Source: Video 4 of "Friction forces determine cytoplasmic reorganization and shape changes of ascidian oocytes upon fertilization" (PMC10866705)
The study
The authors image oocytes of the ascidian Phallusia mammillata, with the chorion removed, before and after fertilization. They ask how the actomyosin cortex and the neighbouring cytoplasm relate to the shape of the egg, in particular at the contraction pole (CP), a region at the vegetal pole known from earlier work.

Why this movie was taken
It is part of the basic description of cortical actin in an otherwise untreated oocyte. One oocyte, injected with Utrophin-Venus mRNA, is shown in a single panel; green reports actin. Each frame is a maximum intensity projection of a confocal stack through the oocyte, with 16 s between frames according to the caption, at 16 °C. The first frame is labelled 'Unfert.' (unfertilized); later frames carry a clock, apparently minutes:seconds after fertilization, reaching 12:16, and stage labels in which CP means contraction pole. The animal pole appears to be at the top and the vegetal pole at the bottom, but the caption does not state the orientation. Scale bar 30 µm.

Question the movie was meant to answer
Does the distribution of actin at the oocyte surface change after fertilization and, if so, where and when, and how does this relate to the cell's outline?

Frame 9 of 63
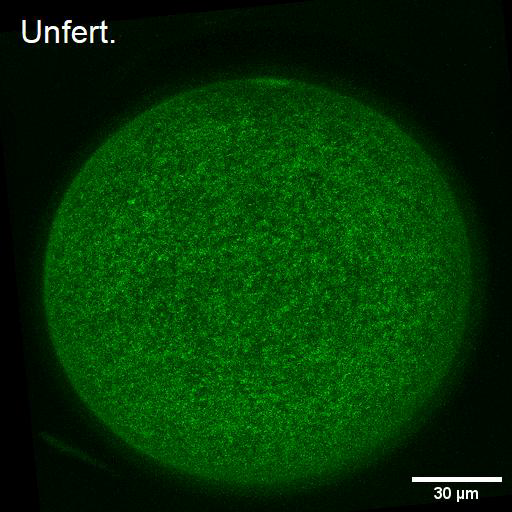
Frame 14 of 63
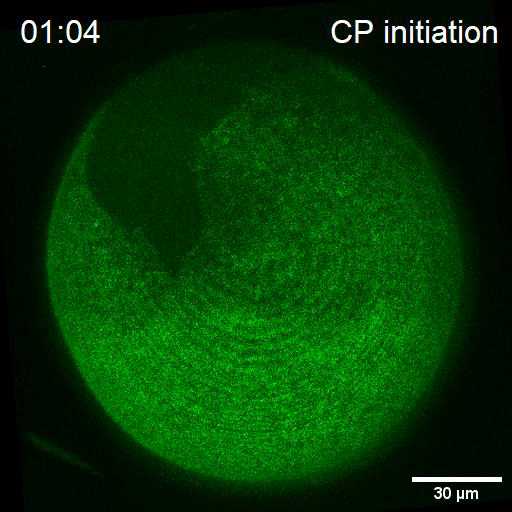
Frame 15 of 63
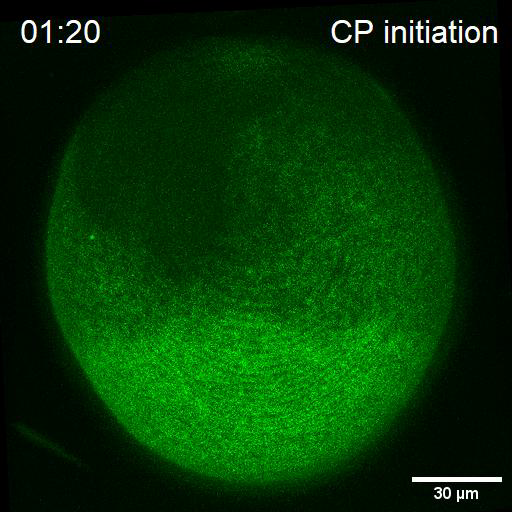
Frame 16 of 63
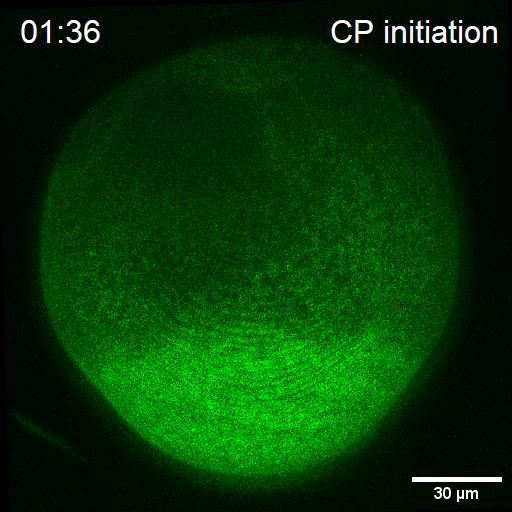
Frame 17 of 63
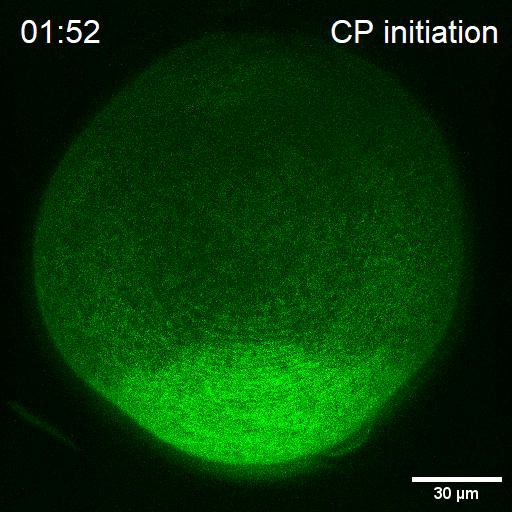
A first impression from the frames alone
The animal cortex opens abruptly like a tear after a slow local thinning. Seen: a faint actin-poor patch appears by 00:16 and deepens slowly to 00:48. Within one 16 s step it is a large, sharp-edged clearing with a pointed vegetal end (01:04), and its border is already diffuse at 01:20. Established: an actomyosin network under tension retracts when it is weakened locally, and another unfertilized oocyte of the study opened within 9 s of a laser cut. Inference: the first step of polarisation may be fracture of a pre-tensed sheet at a weak spot, possibly the sperm entry site. Smooth graded flow or simple disassembly would not easily give the crisp edge. It is one oocyte, and the opening itself falls between two frames.

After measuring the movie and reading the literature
Egg's actin skin tears open after fertilization
After fertilization the actin layer of a sea squirt egg opens suddenly at its animal pole and joins a slowly thinned spot, thought by the authors to be the sperm entry site; the paper already shows both and calls the opening a tear.

What is not shown comes first: no movie resolves the opening itself, no sperm or membrane is labelled, and cortex next to the hole could not be tracked through the decisive 16 s. Fracture and sperm cause are therefore inferences.

What is seen, in one oocyte: from 00:16 a round off-axis patch in the animal half loses actin, 85 to 57 grey levels by 00:48, while the mirror position stays near 90. At 00:48 a second gap is open at the animal pole, separated from the patch by a strip of cortex. One frame later the strip is gone and one clearing, 32% of the animal half, has a crisp left edge and a point where the patch had its vegetal end. So the reader saw a real event, but two depletions join. The right border is soft from the start and the left is still sharp at 01:20.

Does it repeat? An animal-half opening occurs in 3 of 3 other fertilized oocytes, gradually in Video 3, over 18 to 105 degrees in 48 s in Video 7, and as two small notched holes in the centrifuged oocyte of Video 9. The joining with a slow patch is 1 of 1 here and 0 of 1 in Video 9. The unfertilized ionomycin oocyte does not open in its first minutes. A laser cut does open unfertilized cortex.

Tension-driven opening is the best reading. In this oocyte the animal half loses 29% and the vegetal half gains 33% with a 2% change in total. Against it as a general argument, Video 9 gains 43% vegetally with an 11% animal loss and hardly any clearing, and this movie's own total rises 6% before it falls. A smooth flow instability remains a serious rival.

The slow thinning may be another process. Cortex around the patch moves outward only 0.3-0.5 um per step, while imposed movements of 0.7-2.5 um were recovered. But the mirror control varies by 0.4 um, and maximum projection is not mass, so local loss is only favoured.

The paper already has the result. Fig. 2a shows this oocyte, marks the patch as sperm entry and outlines the opening with its notch; Fig. 6a marks the Video 9 openings. The text calls the animal pole weaker, says the patch precedes deformation, calls the opening a tear and tests it by laser cutting. It places the opening at the animal pole, not the sperm patch, and the frames agree. Only the joining in one oocyte is left.

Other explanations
1. Local actin loss alone: likely for the slow patch (about 60%), unlikely for the abrupt opening (about 15%), since the vegetal half gains as the animal half loses in Video 4. Against dismissing it: signal is not conserved in Video 9.
2. Smooth viscous contractile instability without fracture (the paper's axisymmetric model): about 25% as the full account, overlapping with tension-driven opening. It gives vegetal flow; an off-axis sharp notch is not in an axisymmetric model. For it: Video 3 opens gradually (arc 9, 21, 45, 84 degrees), and the right border of the clearing here is soft.
3. Focus, stack or rotation artefact: about 3%. The clearing reaches the limb and central sections of 2 of 2 other oocytes show a gap.
4. Membrane lifting off the cortex (bleb-like): cannot be separated; outline bulges near the animal pole at 00:48; no membrane marker.
5. Patch unrelated to sperm entry: untested; no sperm label.

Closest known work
PMC10866705 (opened; source, nearest): same oocyte, opening, 'tear', sperm patch, laser cuts, tension. Left as new: only that the two depletions join in this one oocyte and that little outflow was measured while the patch formed.
PMC7848089 (opened at keyword passages): C. elegans review; sperm-derived centrosome starts symmetry breaking with local inhibition of contractility and flow. Same: local weakening, then flow. Differs: no passage on tearing found by the search words.
PMC3996625 (abstract only): reconstituted actin cortices break symmetry by myosin-driven flow; droplets, no fertilization.
PMC2738636 (abstract only): symmetry breaking of actin networks on beads; no cell.

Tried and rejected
Low-threshold egg segmentation included labels and halo; redone at a higher threshold. Darkest-spot tracking before fertilization finds only background texture. Straight-line edge fits were unstable on the right, angular fits still noisy; a global gradient measure showed no sharpening. Cortex tracking in the animal half failed at 00:48-01:04. A rim of raised actin around the patch was not sustained: 8.55, 9.04, 8.76, 8.13. Conserved total as a general argument was rejected after Video 9. Fig. 4a as an independent repeat was rejected because it looks like the same oocyte.

